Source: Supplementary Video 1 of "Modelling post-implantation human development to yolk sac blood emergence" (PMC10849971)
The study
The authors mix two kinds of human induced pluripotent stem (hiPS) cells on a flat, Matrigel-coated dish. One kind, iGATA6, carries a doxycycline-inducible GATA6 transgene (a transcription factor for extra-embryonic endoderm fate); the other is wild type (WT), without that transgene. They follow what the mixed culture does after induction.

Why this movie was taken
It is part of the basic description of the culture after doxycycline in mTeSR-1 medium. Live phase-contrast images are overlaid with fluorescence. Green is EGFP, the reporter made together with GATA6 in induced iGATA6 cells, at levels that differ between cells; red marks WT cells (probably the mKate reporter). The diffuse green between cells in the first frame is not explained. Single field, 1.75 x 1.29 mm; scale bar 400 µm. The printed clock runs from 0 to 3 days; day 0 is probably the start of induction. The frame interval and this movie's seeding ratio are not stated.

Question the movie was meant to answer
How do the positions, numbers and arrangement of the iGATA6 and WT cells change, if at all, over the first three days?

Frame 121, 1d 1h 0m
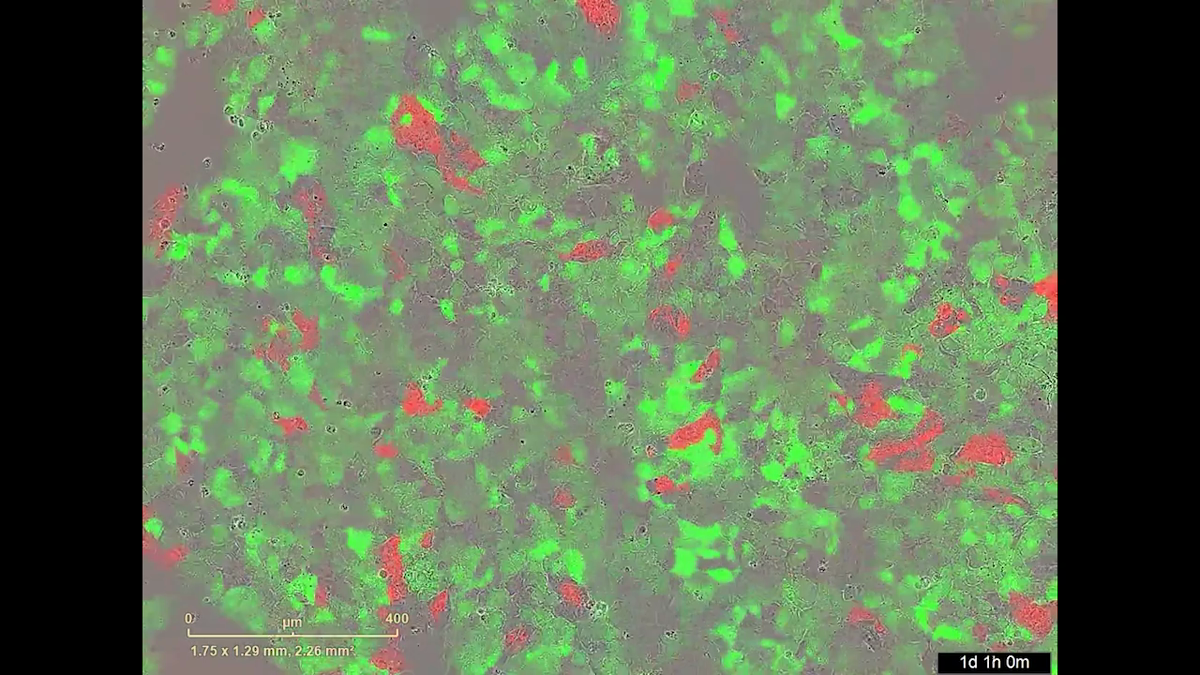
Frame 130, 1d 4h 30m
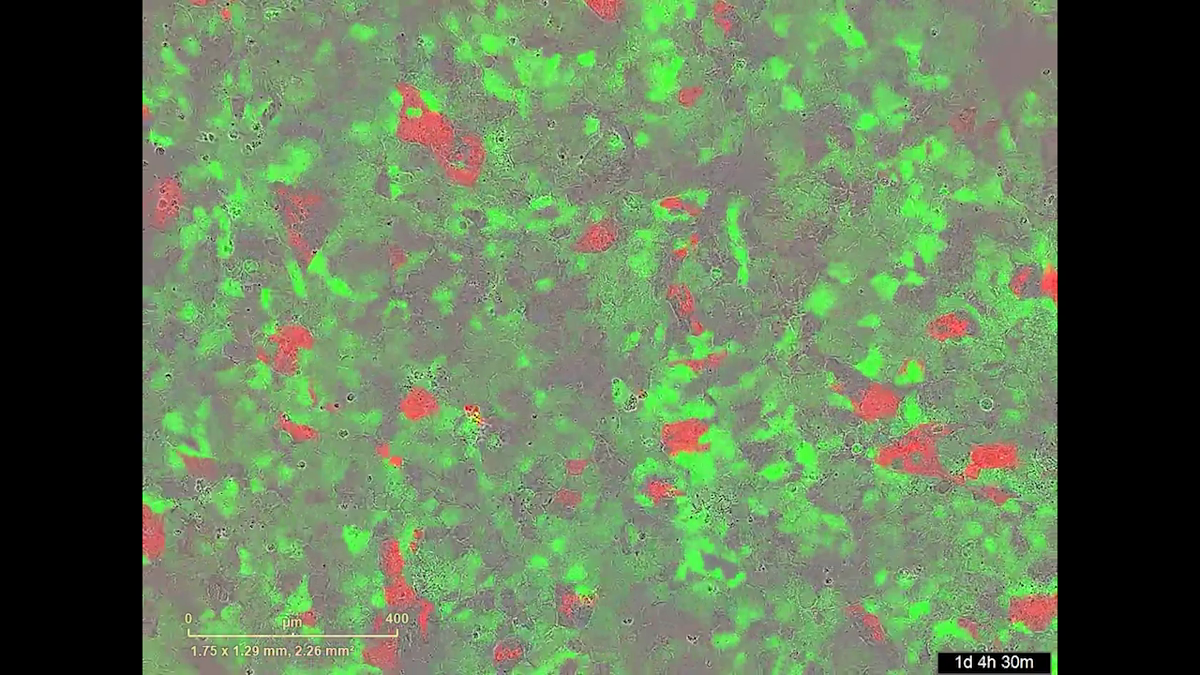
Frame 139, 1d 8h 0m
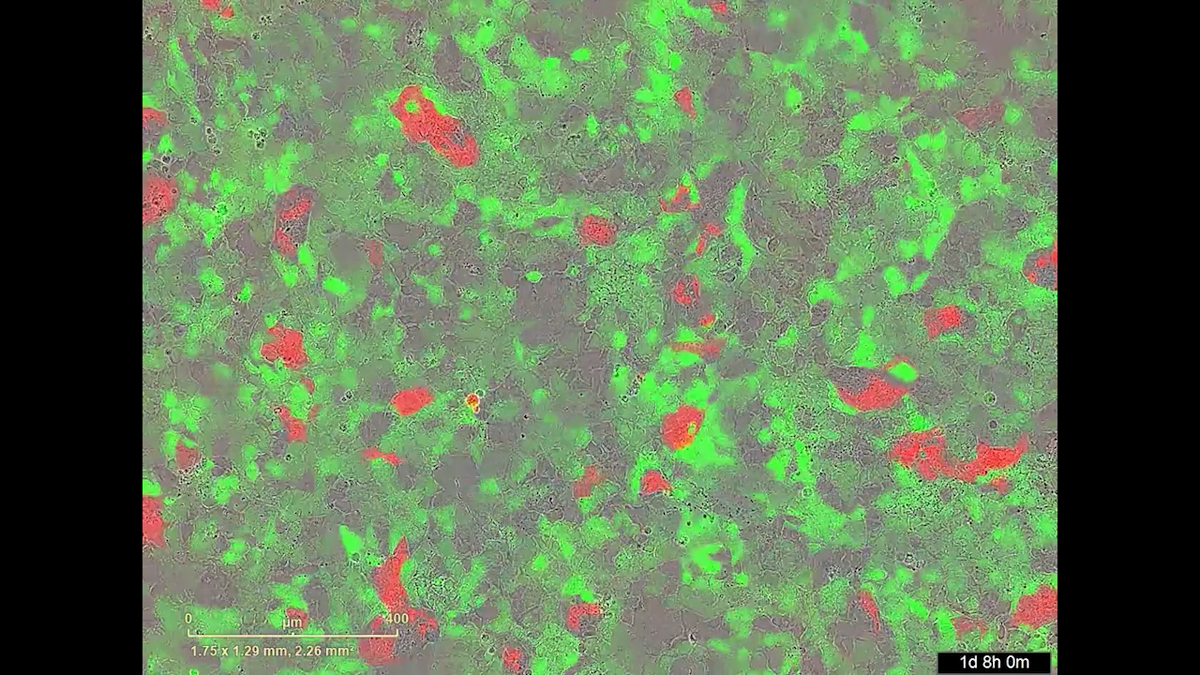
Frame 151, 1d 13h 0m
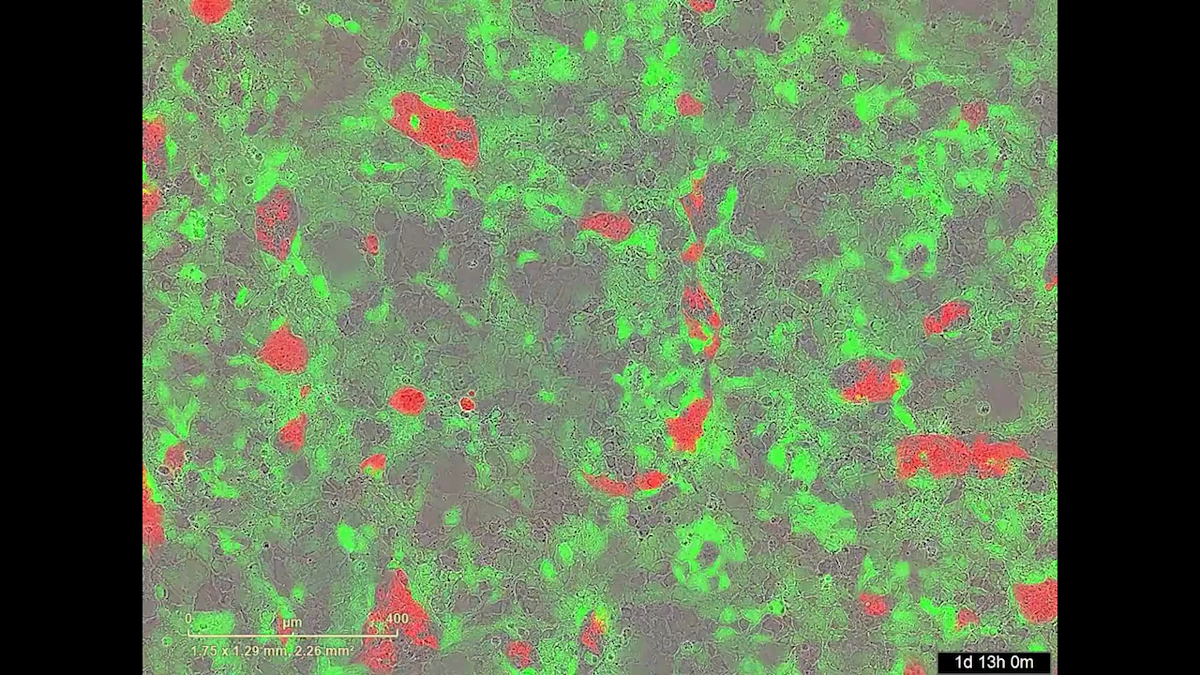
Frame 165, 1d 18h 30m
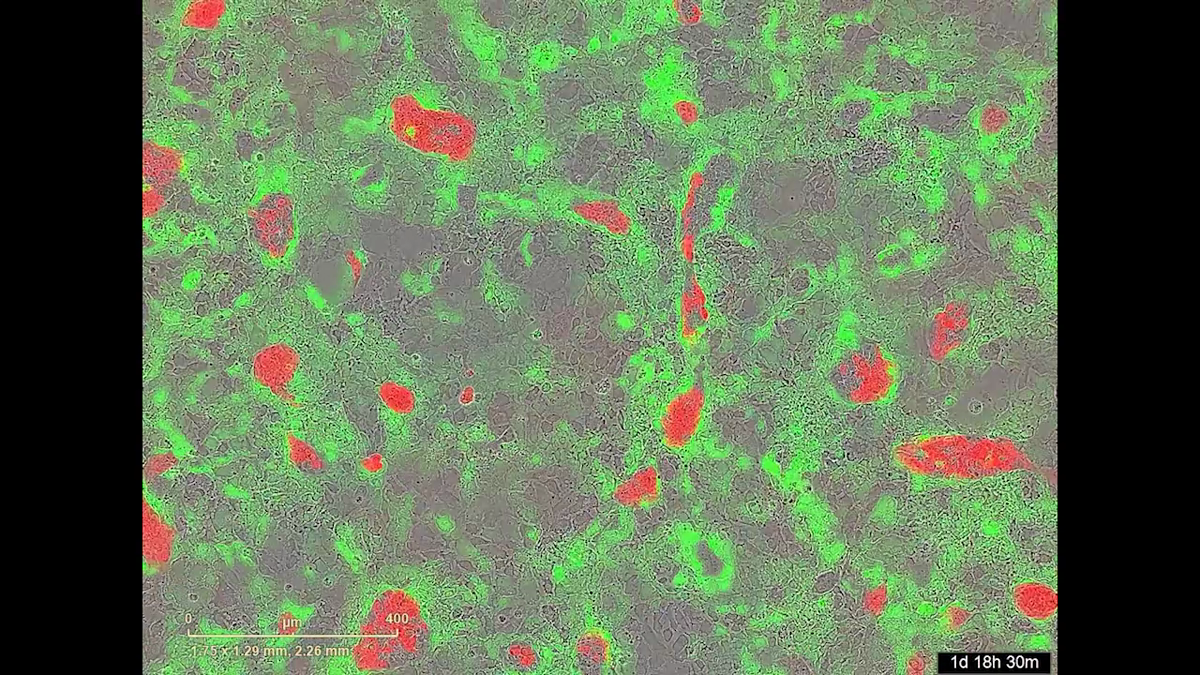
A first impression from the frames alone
Long-lived ring of high-EGFP iGATA6 cells is prefigured about half a day before it becomes obvious, and resists the general EGFP fade. Seen: from about 1d 1h to 1d 4h 30m, very bright iGATA6 cells already border a small gap with little of either signal. By 1d 13h this is a ring. It stays at the same site until 3d, keeping a strong rim while intense EGFP becomes rarer elsewhere. Inference: iGATA6 cells with high transgene output built a stable structure around cells showing neither reporter, or around a cavity, so visible WT cells are not needed for a rim. Contact with the core may sustain expression, or the rim may descend from one high-expressing founder patch. The notes date this ring to 1d 13h; the earlier onset suggests the bright patch came first and the core was captured or excluded within it.

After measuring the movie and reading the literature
Bright ring forms around an unlabelled cell cluster
One long-lived ring of brightly green engineered cells encloses a small cell cluster that shows neither label, and the bright cells and the dark patch are already side by side most of a day before the ring closes; most likely this is an ordinary cluster of the kind this culture makes, with its red label missing.

Tests that would settle this cannot be run here: no staining identifies the core cells, and single cells cannot be traced. Two of the reader's wider ideas also came out weak.

In this culture, induced iGATA6 cells confine wild-type cells into compact clusters. One ring of bright EGFP cells encloses a core with no visible red. It is real: the bright cells come from the bright central colony, a dark patch lies beside them from about 0d 17h, earlier than the reader said, and a nearly closed rim is present by 1d 12-13h and stays to 3d.

Whether the early gap truly foretells the ring is less certain. Backward flow keeps core A dark in 97% of steps, but random dark points have a median of 95%. An automatic score misses the site at 1d 1h and ranks it top at 1d 4h 30m, when another pocket that scored almost as high is later dropped. Bright early neighbours were found for 2 of 3 rings; the third gained a clear rim late. Bright-first capture is therefore not supported as a rule.

Resistance to the EGFP fade is seen but not special. Bright spots remain at 26 of 83 bright sites far from red, 8 of 26 beside red clusters, 2 of 2 in this ring. Patches beside clusters fade as much as patches far away, although mean rim signal around red clusters falls less. Contact with the core as a cause has no support from the patch test; a brighter start is enough, though untested.

The core is probably cellular, not a cavity: it looks compact and granular at 3d. Four such red-negative cores with green rims are present at 3d, and a fifth is faintly red. The texture measure is only suggestive: three of the four cores are at about the 95th-97th percentile of non-red tissue, but just 7 of 23 red clusters reach the 90th. WT cells without mKate were used in the study, and some red clusters here are patchy. iGATA6 cells with little transgene output remain equally possible.

The source paper shows EGFP rings around WT/OCT4 clusters, and Guye et al. 2016 showed that GATA6-heterogeneous cells alone make compact NANOG/OCT4 clusters within endoderm. What is left as new is the history of one unlabelled ring. Practical inference: counting only red clusters here may miss clusters. OCT4/NANOG staining with transgene detection at 3d would decide.

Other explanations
1. Fluid cavity or lumen: about 10%. For: dark, round. Against: granular cell texture at 3d, cell texture in the pocket from about frame 103.
2. Ordinary EGFP-negative iGATA6 tissue or chance enclosure, not a compact cluster: about 15%. For: dark patches that stay dark are common (46% of 300 random points). Against: lasting, nearly complete bright rim; A tops the pocket ranking at 130, 139, 151, 183 and 239.
Separate questions of mechanism:
3. Bright patch first, core captured (reader): about 15%. For: 2 of 3 rings have bright early neighbours. Against: in A dark and bright cells are adjacent when the site is first recognised; B acquired a clear rim late.
4. Contact with the core sustains EGFP: not supported by the available test. Mean rim signal falls less around red clusters (54 to 40) than far off (39 to 22), but individual bright patches fade equally near and far. Thicker tissue or overlap at cluster edges could give the mean difference.
5. High-expressing founder patch keeps its level: cannot tell; A's patch was among the brightest at 151 (153), so it may simply start higher.
6. Unrelated early gap: about 10%; flow error is near core radius.
7. Drift, splice or fold: under 3%.

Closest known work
PMC4729822 (opened, Guye et al. 2016), nearest: a Dox-inducible GATA6 hiPS population with a wide expression range, with no WT cells added, segregates into endoderm and compact OCT4/NANOG clusters with low GATA6; mKate2 WT cells sort into compact red clusters. Same: clusters form without labelled WT cells. Left as new: only the history of one unlabelled ring from about 17 h.
PMC10849971 (opened, source): EGFP rings around WT/OCT4 clusters, same culture; does not follow an unlabelled one.
PMC9481465 (abstract only): XEN/ES sorting by cadherin code.

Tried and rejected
Contact-dependent rim retention: mean rims suggested it, bright-patch test near versus far found no difference. Texture as proof of WT identity: positive control largely failed, 7 of 23. Dark-point backtracking as proof of prefiguration: the null does nearly as well. Steady core growth as proof of a living cluster: fails for C and is not steady in A. Prefiguration at frame 121 by automatic ranking: not found; found at 130. Hidden mKate in core A: none above background. Seeded tracking before frame 125 failed. First texture map was display-saturated and was redone.

